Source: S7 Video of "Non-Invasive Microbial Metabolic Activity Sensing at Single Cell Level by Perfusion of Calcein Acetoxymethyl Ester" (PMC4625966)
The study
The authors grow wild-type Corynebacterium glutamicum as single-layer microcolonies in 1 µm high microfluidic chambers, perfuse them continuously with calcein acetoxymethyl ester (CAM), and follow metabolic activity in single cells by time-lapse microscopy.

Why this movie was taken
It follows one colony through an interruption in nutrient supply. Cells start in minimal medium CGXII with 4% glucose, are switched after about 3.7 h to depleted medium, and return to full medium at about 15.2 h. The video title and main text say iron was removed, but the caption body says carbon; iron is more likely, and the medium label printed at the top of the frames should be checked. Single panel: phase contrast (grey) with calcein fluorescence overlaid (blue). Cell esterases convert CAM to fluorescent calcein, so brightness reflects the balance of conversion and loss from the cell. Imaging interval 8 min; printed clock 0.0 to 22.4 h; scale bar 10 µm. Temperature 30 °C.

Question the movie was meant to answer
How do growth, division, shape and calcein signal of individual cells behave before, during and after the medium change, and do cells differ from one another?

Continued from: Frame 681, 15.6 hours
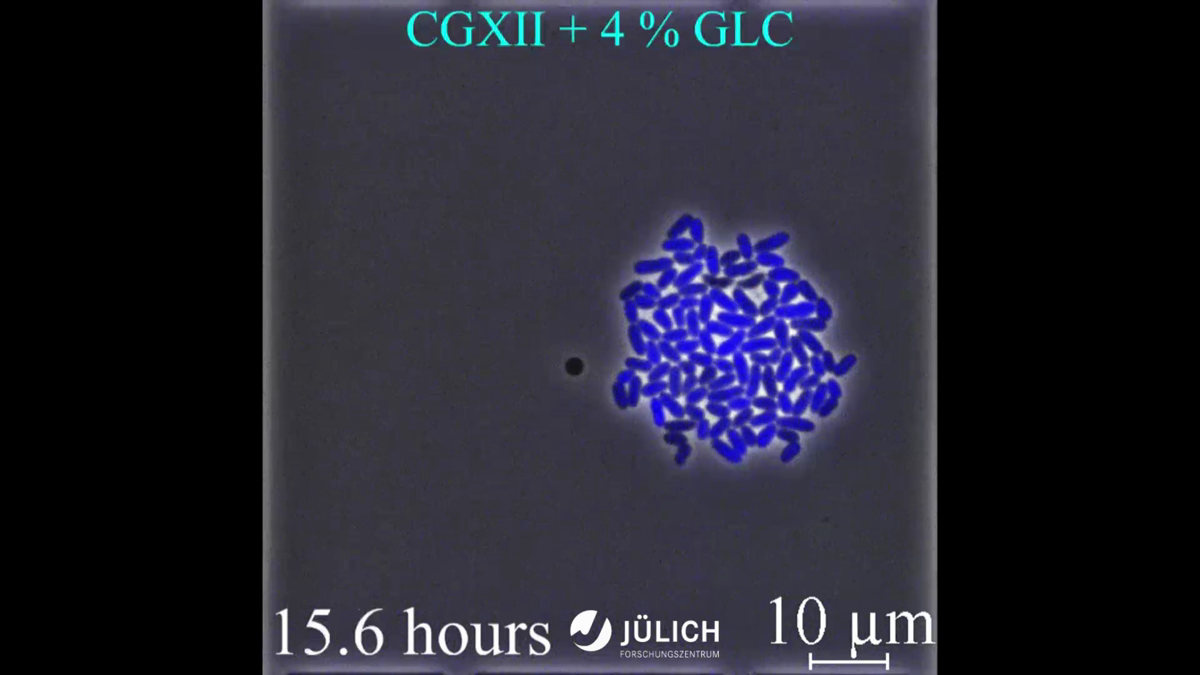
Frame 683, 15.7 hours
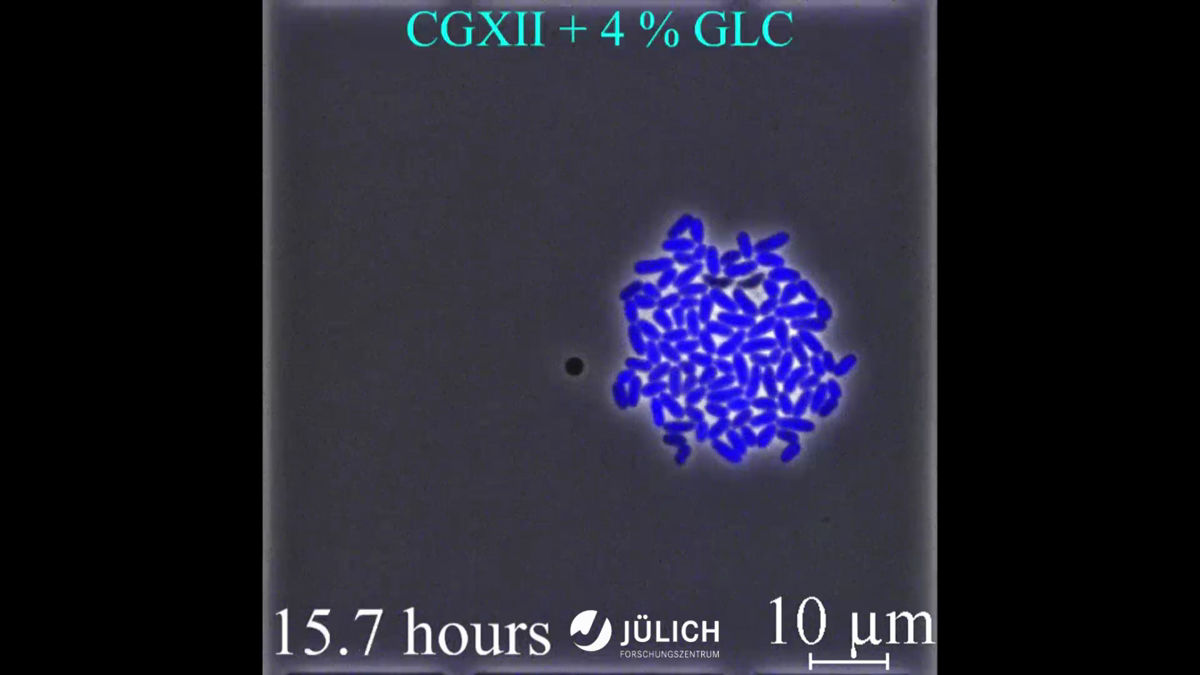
Calcein rises across the intact colony, with mean brightness up by nearly a third within about one imaging interval, while cell positions and number hold and no new division appears. Rim and upper cells that were darker at 15.6 h are now brighter, and even the dim lower-left rim pair gains slightly while remaining among the weakest. The rise comes within about 0.4 h of iron's return, as the first rise came just after iron was removed.

A shared, rapid gain without growth suggests more or fresher CAM reaching the cells, as proposed for the first switch, rather than renewed metabolism in each cell. Opposite changes in iron giving the same response argue against iron itself as the cause; returning iron would, if anything, quench calcein. A companion iron-switched colony brightens at the same step, so this is not peculiar to these cells. A single brighter time point could also be an illumination fluctuation, so it must persist to count.

The two collapsed upper-interior cells stay dark beside brightening neighbours, which fits lost membrane integrity: any calcein they still made would leak out. The dim rim pair, by contrast, still holds dye.

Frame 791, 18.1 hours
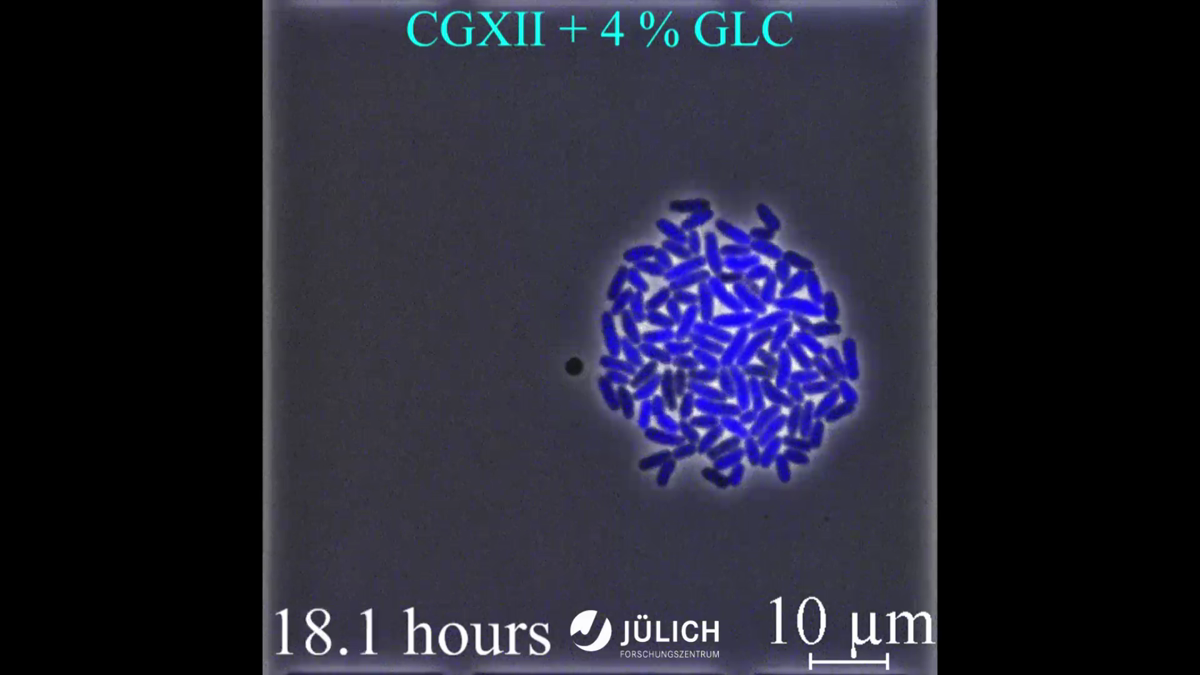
Restored iron is letting the colony regrow after a lag. Its footprint barely expands until about 16.5 h, then grows faster. It ends roughly a third larger, with most of that gain after 16.9 h and many rods visibly longer. An upper-rim rod snaps into a V by 16.5 h, and other rim pairs splay later. Cells probably had to import iron and rebuild iron enzymes first. By 17.5–18.1 h the area doubling time is about 3 h, still slower than before starvation.

The calcein rise lasts until about 16.1 h, so it was not a one-frame flicker, but then fades, rim first, again resembling a CAM pulse. Dilution explains little of this early loss, so export re-energised by respiration, iron quenching or falling dye supply is likelier; after 16.9 h the colony-wide fall is close to what growth alone would give.

A group of lower-left interior cells darkens gradually from 16.9 h beside bright neighbours. They keep full-width bodies, unlike the collapsed cells, suggesting altered export or hydrolysis rather than lysis. The second collapsed cell fades from phase-dark to a pale ghost by about 17 h, so it has leaked its contents and lysed, whereas the first keeps a dense, calcein-free body.

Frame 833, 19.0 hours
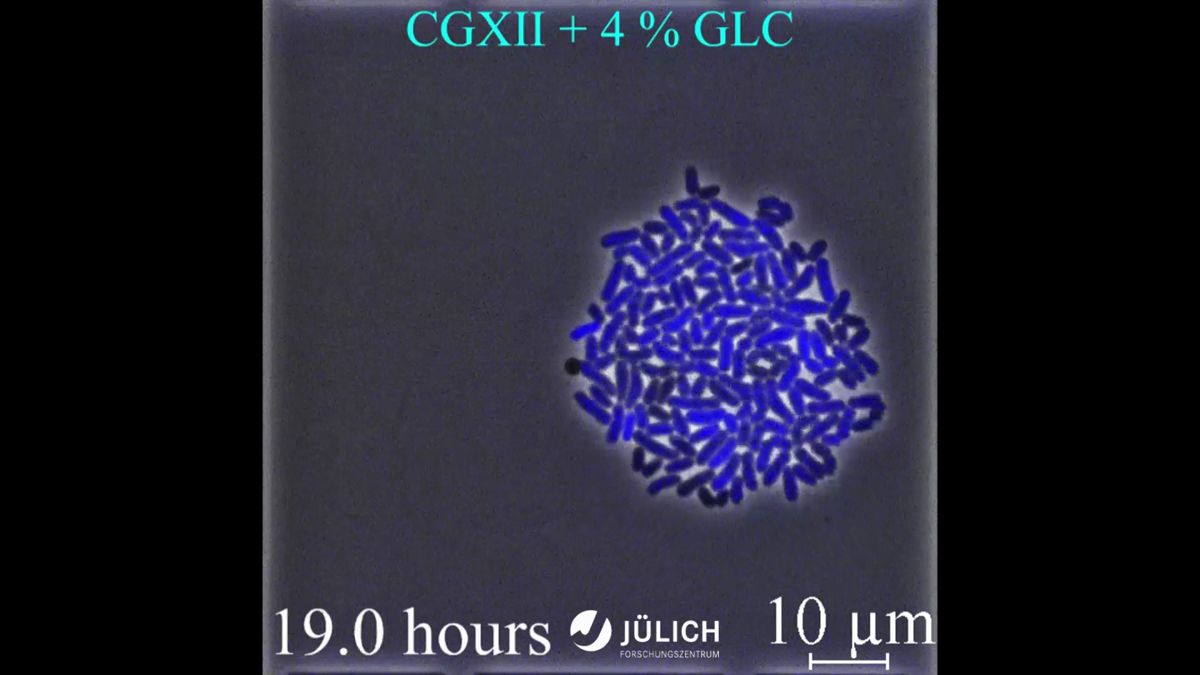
The colony has now largely recovered its growth rate: its footprint expands by roughly a third in 0.9 h, an area doubling time of a little over 2 h. Rods that lengthened after resupply now divide in a burst: pairs snap apart around the rim from 18.5 h, and mean cell length drops from about 3.0 to 2.6 µm between 18.6 and 19.1 h. The shared restart probably partly synchronised their cycles as iron-dependent respiration and ribonucleotide synthesis recovered.

Calcein falls by about a quarter, just what growth alone would remove, so little net calcein is being added and extra export is not needed to explain it. One left-rim division behaves differently. A long rod with ordinary calcein snaps at 18.6 h and both daughters are suddenly darker, the larger one almost empty. It stays dark until 18.9 h, then by 19.0 h is brighter than its neighbours, while its sister remains dim. Growth cannot change calcein that abruptly; perhaps snapping briefly breached the envelope, releasing dye and then letting more CAM in. The dim lower-left group and the first collapsed cell's dark body remain.

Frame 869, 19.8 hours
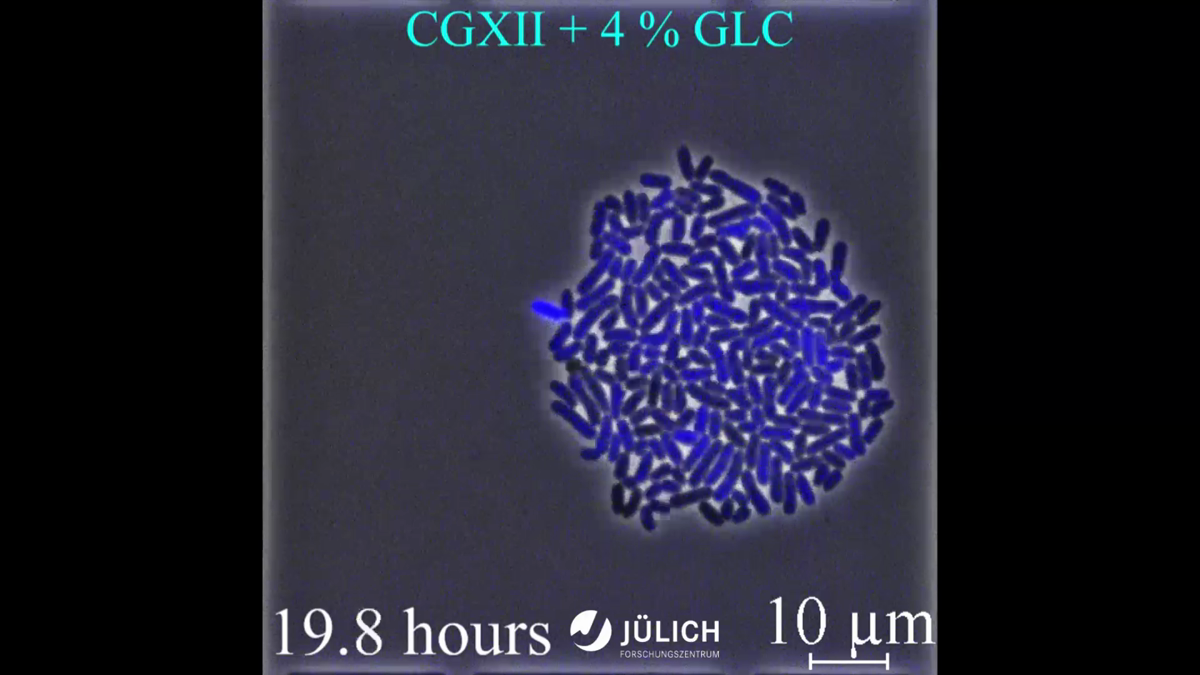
The colony keeps growing while one rim cell diverges sharply in its handling of calcein. The footprint expands by roughly a third in 0.8 h, a doubling time near 2 h, with mean cell length steady at about 2.6 µm, so division now keeps pace with elongation. A long upper-left rod snaps into a folded pair by 19.3 h, and a new V appears on the left rim by 19.8 h.

Most cells dim, including the formerly bright lower-left rim rod, so high signal is not always lasting. The average fall, about a quarter, again matches dilution by growth. The bright left-rim daughter instead reaches this overlay's ceiling by about 19.2 h. A lower-gain close-up of the same rod shows its calcein still rising, at least doubling between 19.1 and 19.8 h, while its length changes only from about 3.8 to 4.1 µm. Its sister stays dim and elongates. CAM must therefore still be arriving, and the rod gains far faster than missing dilution alone allows. It probably exports less, admits more CAM through an altered envelope, or hydrolyses faster; higher general metabolism is not required. The lower-left interior group stays dim and full-width, which still argues against lysis.

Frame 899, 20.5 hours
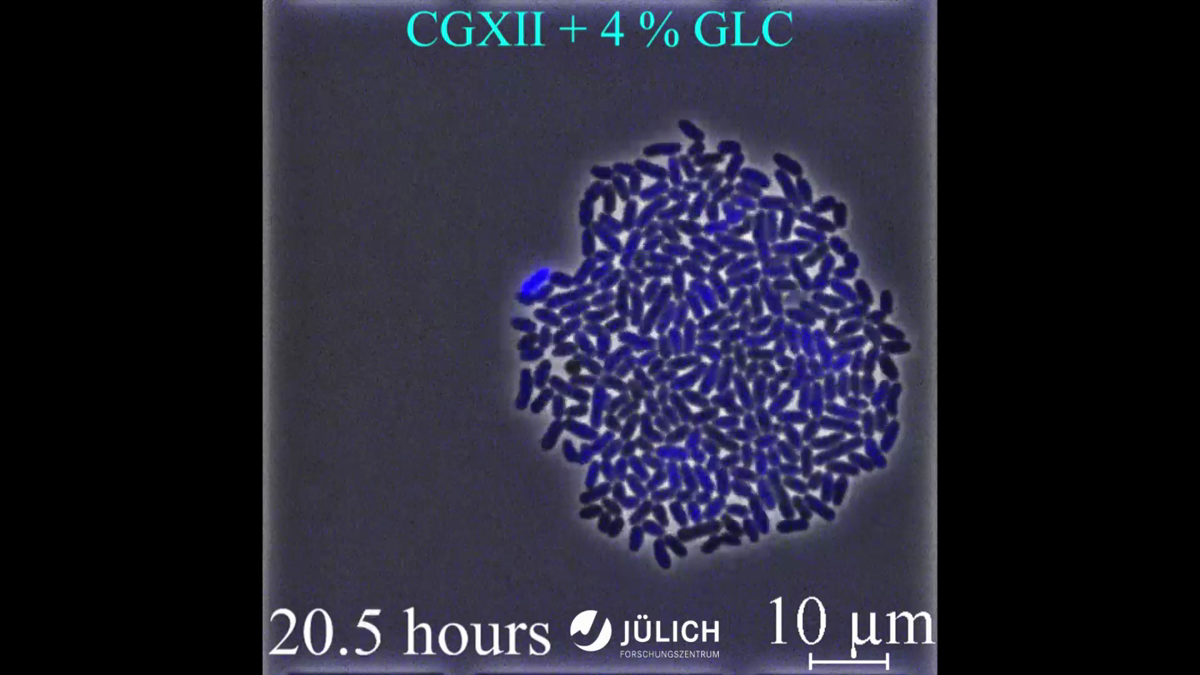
The colony is now growing at about its pre-starvation rate: its footprint expands by roughly 30% in 0.7 h, an area doubling time near 1.8 h. Divisions are spread through the interval. The elongated left-rim rods break into angled pairs and many rods in the lower interior are replaced by short ones around 20.2 h, but mean cell length stays near 2.6 µm across the colony. No second colony-wide burst is evident one generation after the first, so the synchrony imposed by iron resupply was weak or is already lost.

Calcein keeps falling by about a third; growth alone would remove about a quarter. Small brighter groups nevertheless persist in the lower, right and upper interior, probably as relatives inheriting similar envelope, esterase or exporter states. The dim lower-left area also fills with short rods, so low calcein there is compatible with division, strengthening the case against lysis.

The bright left-rim rod has stopped elongating at a little over 4 µm, and its calcein peaks near 20.1–20.2 h. Its dim sister meanwhile lengthens, divides and snaps at 20.5 h, and that snap swings the bright rod over. So the two daughters of one division now differ in both growth and calcein.

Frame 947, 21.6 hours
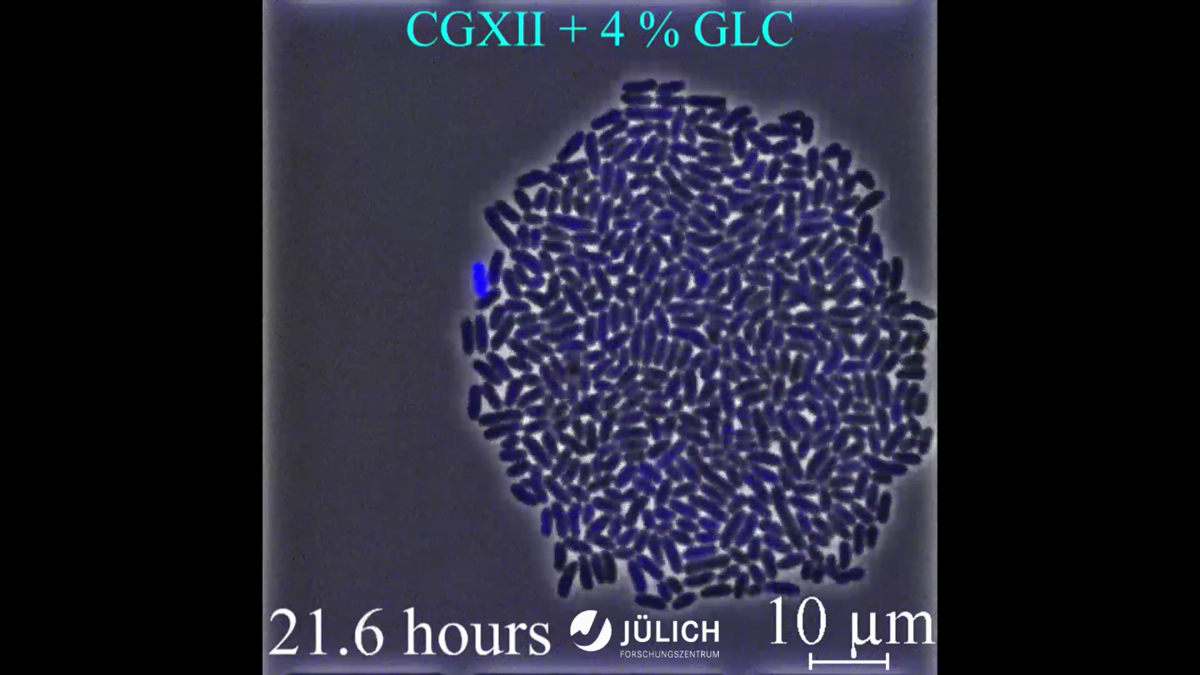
The colony keeps growing at its recovered rate. Its footprint expands by about 55% in 1.1 h, an area doubling time of 1.7–1.8 h, and the right rim now reaches the chamber wall, so confinement may soon limit expansion there. New angled and side-by-side pairs appear around the rim with no clear collective burst, as expected if cells now divide independently.

Calcein falls throughout by nearly 40%, close to the third that growth alone would remove, and the brighter interior groups almost merge into a uniform low level, leaving a faint cluster in the lower interior.

The bright left-rim rod is the exception: it turns upright by 20.8 h, then stays about 4.2 µm long without visible division, while its sister's offspring grow beside it. It looks saturated here, but a lower-gain close-up shows its calcein falling by nearly a third until about 21.3 h, then recovering slightly. With no growth to dilute it, that fall means loss by export or leakage exceeded hydrolysis, so the rod exchanges dye rather than simply hoarding it. It still holds far more than its neighbours, so its membrane is probably intact. In other work, live dividing *C. glutamicum* showed moderate calcein and non-growing, antibiotic-tolerant cells intense calcein (PMC5007472).

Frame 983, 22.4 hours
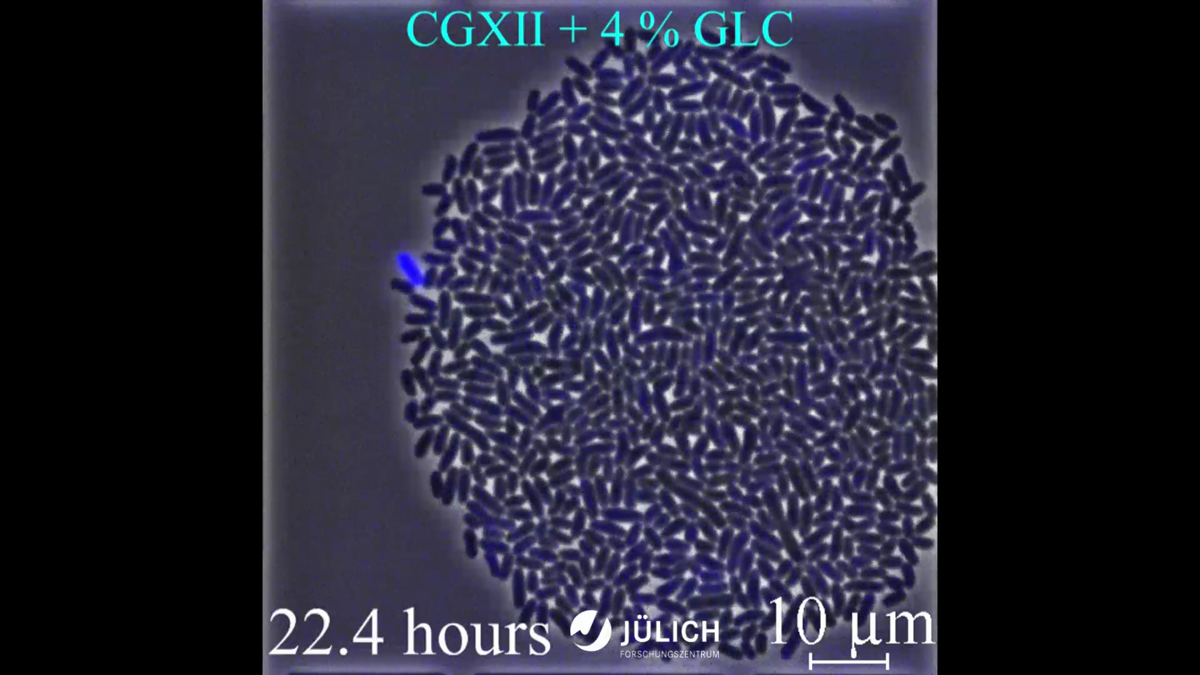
The restored colony keeps growing at its pre-starvation rate, and the chamber wall now redirects its expansion. Its visible footprint gains about a third in 0.8 h, an apparent doubling time of 2 h or less. Contact with the right wall broadens to about twice its former length, while the left rim advances about 9 µm, so growth across the packed sheet pushes cells toward open space. Left-rim rods give way to short, splayed daughters around 22.0 h; tight packing makes it hard to tell whether the interior divides at the same time.

Calcein falls by roughly another third, slightly more than growth alone would remove, so dividing cells still gain little net dye. The bright rim rod behaves in the opposite way: its calcein recovers, while its length stays about 4.2 µm beneath the glow and it does not visibly divide. At about 22.0 h the dim cell at its base, part of its sister's lineage, divides and snaps, which rocks the bright rod as neighbours push it outward. The rod is probably intact and esterase-active but arrested, so the brightest cell here is not growing while its dim relatives are. Restored iron brought back colony growth without making its cells uniform.

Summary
*Corynebacterium glutamicum* elongates at its poles, divides and snaps into angled pairs, while calcein reports the balance of CAM entry, hydrolysis, loss and dilution. In full medium, the founders grew to about 17 cells by 3.7 h, doubling roughly every 1.7 h as calcein fell unevenly. The printed label shows that iron was then removed. Growth continued, probably on stored iron, to about 55–60 cells by 6.7 h, then slowed: area doubling took about 4.5 h by 9.3 h, 10 h by 12.1 h and 17 h by 14.9 h, yet most cells stayed intact and calcein-bright, as continued hydrolysis with little dilution would allow. After iron returned between 15.3 and 15.6 h, growth lagged until about 16.5 h. Rods then lengthened, divided in one burst near 18.6–19.1 h, and the colony regained a doubling time of 1.7–2 h. Calcein fell as growth resumed. By 22.4 h hundreds of dim cells pressed against one wall, with one bright rod at the opposite rim.

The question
The movie answers it partly. Colony growth is clear: fast before, slow but not zero without iron (9.3–14.9 h), and restored after a lag (16.5–19.0 h). Shape changed reversibly: mostly short rods when starved, longer rods after resupply, then short daughters. Calcein stayed high during slow growth and low during regrowth, so brightness did not track growth rate. Brief rises after both switches (3.9 h; 15.7–16.1 h), also seen in a companion iron-switched colony, suggest that dye delivery mattered too. Cells clearly differed: dim rim pair, 12.1 h; collapsed cells, 14.4 and 15.6 h; bright rod, 19.0–22.4 h. Near-saturation, missing lineages and no iron-replete control leave metabolic activity and causation unresolved.

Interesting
1. One left-rim rod came from a division at 18.6 h, went almost dark at the snap, then turned bright within one imaging interval at 19.0 h. It stayed near 4.2 µm and did not divide through 22.4 h, while its dim sister grew and divided by 20.5 h. The contrast is certain, the cause unknown; an envelope damaged at snapping is a guess. Track its lineage with a growth reporter, measure calcein efflux after CAM washout, and compare exporter and mycolate mutants.

2. Two nearby upper-interior cells lost calcein abruptly, at 14.3–14.4 and 15.3–15.6 h, and looked slimmer. The first collapsed before iron returned and kept a dense body; the second collapsed across the switch and faded to a ghost by about 17 h. Membrane failure is likely. Shared ancestry, local damage or prophage activity could explain their proximity, but that is a guess. Test with propidium iodide, lineage tracking, a prophage reporter and a prophage-free strain.

3. After iron returned, calcein fell almost exactly as the colony grew: mean brightness multiplied by footprint stayed within a few per cent from 15.7 to 19.8 h, then dropped by about a quarter by 22.4 h. Dilution of existing dye could therefore explain most of the dimming, with little net synthesis in dividing cells. Confidence is moderate, because the overlay is near saturation at the start and cells share glow. Test with unsaturated imaging, fresh CAM pulses and a growth-arresting drug.

